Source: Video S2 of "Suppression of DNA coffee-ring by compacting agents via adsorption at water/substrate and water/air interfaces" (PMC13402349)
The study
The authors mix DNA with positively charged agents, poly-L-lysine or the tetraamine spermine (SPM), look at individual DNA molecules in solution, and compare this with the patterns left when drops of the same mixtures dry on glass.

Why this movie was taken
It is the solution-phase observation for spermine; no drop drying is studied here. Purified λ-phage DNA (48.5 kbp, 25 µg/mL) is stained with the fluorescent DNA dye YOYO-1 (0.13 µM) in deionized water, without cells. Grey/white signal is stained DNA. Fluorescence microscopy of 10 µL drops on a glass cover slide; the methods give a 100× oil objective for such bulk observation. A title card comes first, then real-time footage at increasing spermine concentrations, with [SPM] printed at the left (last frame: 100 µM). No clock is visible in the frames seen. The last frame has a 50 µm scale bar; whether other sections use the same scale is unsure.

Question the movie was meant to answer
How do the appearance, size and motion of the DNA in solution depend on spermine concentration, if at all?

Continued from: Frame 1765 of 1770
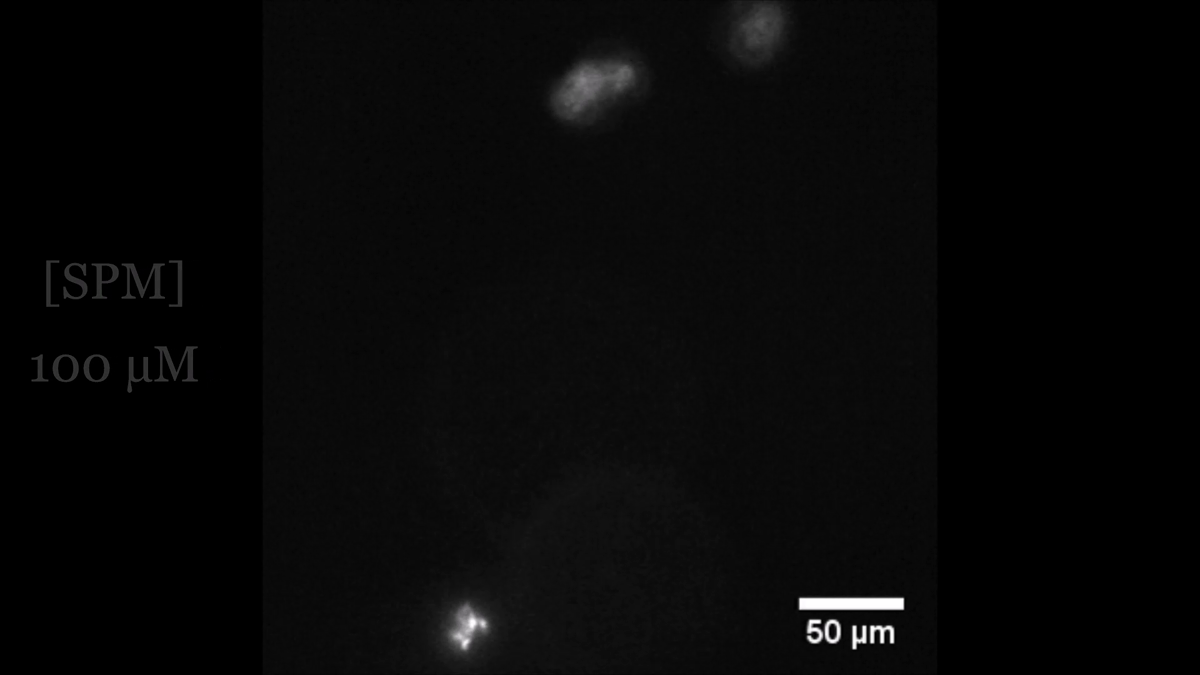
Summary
Λ-DNA is a charged, flexible polymer, and its shape depends on phosphate repulsion, thermal bending and counterions. From 0 to 10 µM spermine (frames 93–929), stained DNA forms loose, dim coils or clusters that spread, bend and tighten reversibly. Their centres mostly move little while their shapes keep changing. At 20 µM (933–1137), most distinct pieces are small bright spots, with some hazy patches remaining. Spermine probably now neutralizes enough phosphate for chains to collapse. At 30 µM (1141–1349), a few large, knotted aggregates replace the spots, so attraction now joins many molecules. At 60 µM (1353–1557) and 100 µM (1561–1765), DNA stays in rough, cohesive bodies that drift together, probably with flow, and pass through focus. The cuts probably separate different mixtures, so the movie shows states at each dose; no chain was clearly seen collapsing or joining an aggregate.

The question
The movie answers partly: clearly for appearance, less well for size and motion. Distinct pieces hardly change from 0 to 10 µM: about 40–50 per field, typically 7 µm long by the scale bar. At 20 µM they jump to about 80, rounder and 4.5 µm long, near the blur limit, and from 30 µM become aggregates of about 20–40 µm. The change thus looks like a step rather than gradual shrinkage. Absolute sizes are unsafe: the bar implies a field about 320 µm wide, too wide for a 100× objective on most cameras, so it may overstate lengths several-fold. Coils fluctuate in place; spots at 20 µM turn over about three times faster without shared drift, which fits faster diffusion; aggregates largely keep their form and are carried together, so their own mobility is unknown. One field per dose limits the conclusion.

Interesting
The step lies between 10 and 20 µM, bracketing the estimated 19 µM charge match. In the companion poly-L-lysine movie (Video S1), spots dominate at 80 µM and large aggregates appear at 100 µM, apparently counted as charge, so two different condensers switch near the same total charge. I am fairly confident for this salt-free, concentrated DNA. In 80 mM KCl with very dilute DNA, the change needs several tens of µM spermine, far above charge match (PMC7956460). Titrating at several DNA concentrations, with and without salt, would separate total charge from free spermine.

Aggregates stay jagged and branched (1349, 1557, 1765), and one turns as a single piece at 30 µM. Condensed particles may stick on contact and be too rigid to merge, more like a gel than a liquid. The roughness is clear, the mechanism a guess. Photobleaching recovery, two-colour mixing of separately stained DNA, and warming or added salt could test it.

Distinct patches are far fewer than the stated DNA concentration predicts, before and after collapse. Sparse YOYO-1 stains λ-DNA unevenly and redistributes very slowly, especially at low salt (PMC3799460), so the bright pieces may be a heavily stained minority; joined chains are another possibility. I am unsure. Heating the stained DNA, diluting it, and calibrating the scale would help.

